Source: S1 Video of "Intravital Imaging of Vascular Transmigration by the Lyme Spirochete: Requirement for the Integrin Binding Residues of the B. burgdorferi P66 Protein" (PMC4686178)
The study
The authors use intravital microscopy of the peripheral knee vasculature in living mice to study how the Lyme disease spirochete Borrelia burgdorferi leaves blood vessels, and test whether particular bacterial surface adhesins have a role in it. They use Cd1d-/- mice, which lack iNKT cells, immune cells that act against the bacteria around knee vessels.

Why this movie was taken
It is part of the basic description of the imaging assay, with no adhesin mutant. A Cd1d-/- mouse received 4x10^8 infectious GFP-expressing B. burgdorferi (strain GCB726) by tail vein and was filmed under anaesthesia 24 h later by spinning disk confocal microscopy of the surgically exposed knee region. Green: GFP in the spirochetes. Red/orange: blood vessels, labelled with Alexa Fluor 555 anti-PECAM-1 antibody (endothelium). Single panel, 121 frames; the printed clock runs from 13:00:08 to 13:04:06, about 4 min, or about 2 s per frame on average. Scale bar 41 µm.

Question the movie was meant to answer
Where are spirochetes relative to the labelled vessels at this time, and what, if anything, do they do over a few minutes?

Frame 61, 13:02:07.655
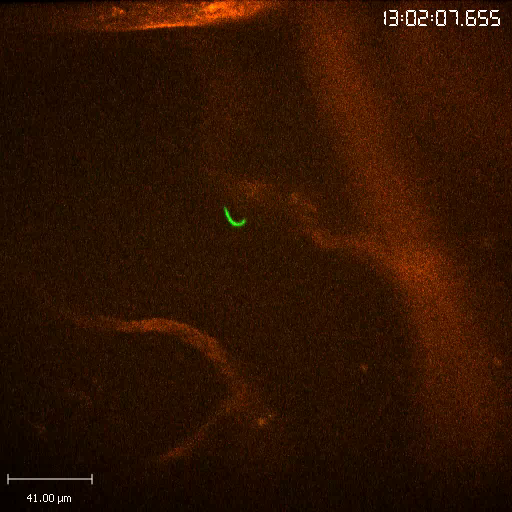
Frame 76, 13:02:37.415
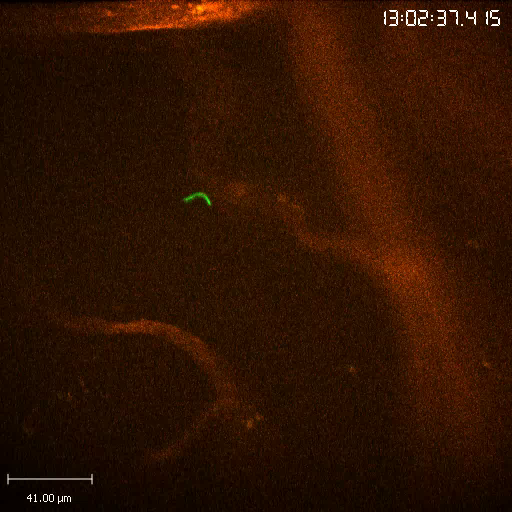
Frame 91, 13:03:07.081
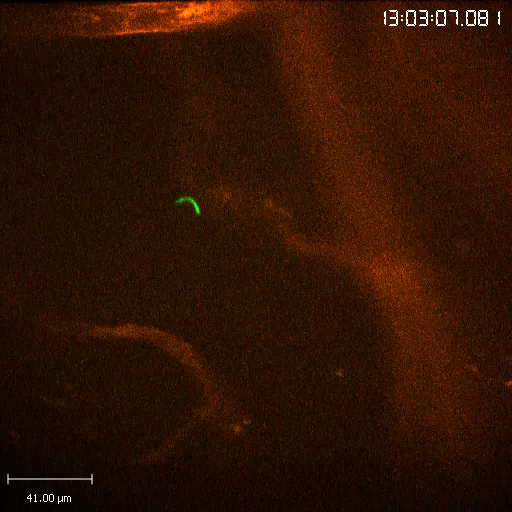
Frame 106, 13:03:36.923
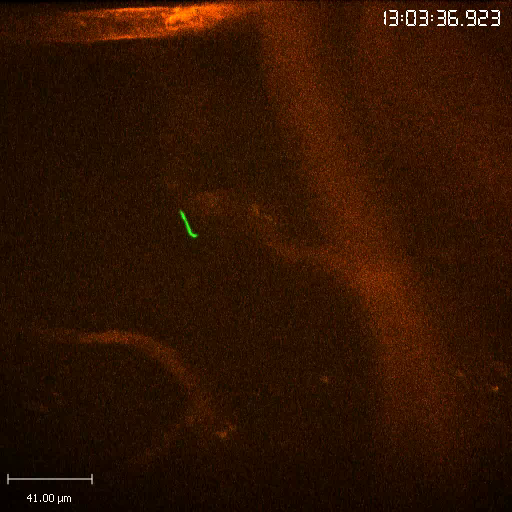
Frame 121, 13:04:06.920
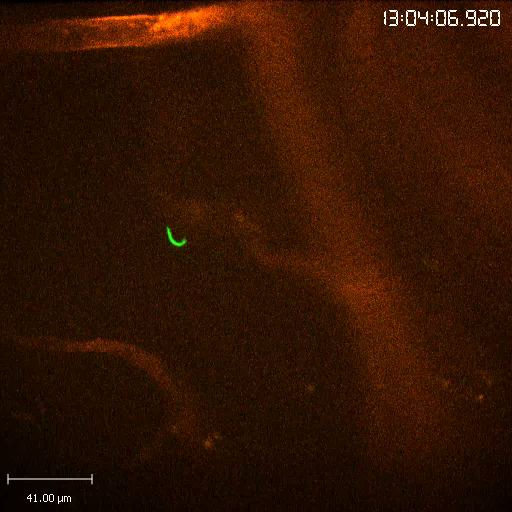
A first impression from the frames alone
After three minutes on one route, the spirochete turns more tightly and enters a new limb toward the capillary. The frames show a sharper hook at frames 97-107, a narrow U at frame 110 and a steep S at frames 114-117, a shape not sampled earlier in the sheets. My notes estimate a radius near 2 µm instead of 3.5 µm and a limb 4-6 µm off the old one. The larger vessels keep nearly the same spacing between frame 1 and frame 121 by eye, so gross tissue strain is a poor explanation, though local matrix shift is not excluded. Inference: repeated reversals may act as a search that eventually finds or opens a side gap. The switch follows the long excursion through the second bend, so re-entry at another depth or body orientation is an alternative.

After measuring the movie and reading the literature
Lyme bacterium retraces one path, then changes route
In one living mouse knee, a single Lyme disease bacterium ran back and forth along nearly the same curved path for about three minutes and then, on two visits in a row, turned more sharply at one bend and followed a line up to 5 micrometres from the old one, either a new route or a local shift of the tissue.

What cannot be settled comes first: this is one bacterium, one switch, one optical plane and no matrix label. A true branch cannot be told with certainty from local yielding of the tissue.

The spirochete lies beside, not within, the sharply labelled vessels. After removing about 46 µm of drift with three concordant vessel patches, its body follows a winding line about 49 µm long. From frame 14 to 95 no point leaves that line by more than 0.8 µm, through repeated reversals. The first visit ran up to 1.2-1.4 µm from the next three, so the line is not perfectly fixed.

The reader's event is real. On four visits to the U-bend the radius is about 4 µm; in frames 99-116 it is about 2.5 µm, and the limb beyond stands up to 5.2 µm from the old one. Of five re-entries, the first three took the old limb, the fourth the new one and the fifth the new one again. A route drawn only from the second new entry predicts the first to 0.06-0.15 µm rms. Across the switch the opposite limb changed by about 0.4 µm and the nearby capillary by 0.5 µm or less.

A tilt about the fixed limb fails (rms 1.7 µm against about 0.4). A shear of about 0.6 confined to a few micrometres would fit. The opposite limb crept about 1 µm during the movie, and in frames 120-121 the left side of the body lay about 2 µm off its old limb. I put a change of route at about 60% and local deformation at about 27%.

The idea that reversals search for or open gaps is untested. The switch followed the longest absence from the bend, about 52 s against about 26, 8 and 22 s, but that is one event, and the left limb changed after a shorter absence. The second movie shows shuttling on a straight line, with no switch.

The source paper says only 'to-and-fro'; its eight figures show a scheme, stills, counts and rates. The nearest paper opened, on Leptospira at an agar edge, already proposes trial-and-error by reversal (PMC7434897); back-and-forth motion in mouse skin is also known (PMC2408724). What is left as new is one measured case of a reused path followed by a different limb in living tissue. The main gelatin study could not be opened. Volumetric imaging with a collagen signal, over many reversals, would decide it.

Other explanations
1) Local matrix deformation moved the path (about 27%). For: a free shear along the limb maps new on old at rms 0.39 µm, like earlier visits (0.30-0.37); a smaller shift of 1.2-1.4 µm between visits 1 and 2 and 1 µm creep of the left limb show that the tissue near the path is not fixed; frame 121 fits the old U after a 2.7 µm shift (rms 0.13), though a short arc fits easily. Against: needs a shear of about 0.6 within a few µm and within about 50 s, with the left limb moving only 0.4 µm and the nearby capillary 0.5 µm or less; both new entries coincide.

2) Same route seen at another tilt (about 8%). A rotation about the left limb fails: rms 1.72, max 5.4 µm, against 0.38-0.43 for earlier visits. GFP stays bright, about 1.2-2 µm wide, along the new limb. Against that: projected length in the new bend is 12.95 µm against 14.3 in visit 2 and 13.1 in visit 4, so some added tilt is possible. A branch at another depth is not excluded but would still be another route.

3) Drift, splice or segmentation artefact (under 2%): checks.

4) The cell changes its own curvature without a guide (about 3%): successive body points follow one curve in frames 109-117.

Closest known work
NEAREST, PMC7434897 (opened in passages): Leptospira reverse more when one end is in agar, and the authors propose that back-and-forth trial-and-error finds more accessible routes (their Fig 2E). Same: the idea. Left as new: one B. burgdorferi in living tissue with a measured, reused path and then one different limb.

PMC2408724 (opened in passages): GFP B. burgdorferi in mouse skin 'frequently translated back and forth repetitively', reversing more around visible obstacles. Same organism and habit; path reuse and switching not measured in the passages read.

PMC13188907 (opened in passages): P. aeruginosa flagella swing between adjacent agar pores before escape. Different organism and in vitro.

PMC8648790 (opened in passages): simulated run-reverse polymers in porous media; theory only.

PMC5318424 (opened in passages): review restating the source paper's back-and-forth motion.

PMC10434219 (opened in passages): follow-up knee study; no route analysis found.

PMC3286914 (gelatin and skin motility): not readable here, an unchecked possible precedent. PMC6502825: abstract only.

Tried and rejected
First segmentation caught the scale bar in most frames; redone with it masked. The 'top vessel' patch drifts differently, left out. The first absence time, 75 s, was wrong for this purpose: it used a cut-off that the first new entry never crossed; with a cut-off near the bend it is about 52 s. The first composite of the new route mixed both entries, so a held-out route was built. In that table some maxima near 3 µm for old visits 1 and 3 arise because those reference routes end short of the deepest frames. Shear fits do not separate a branch from local deformation.

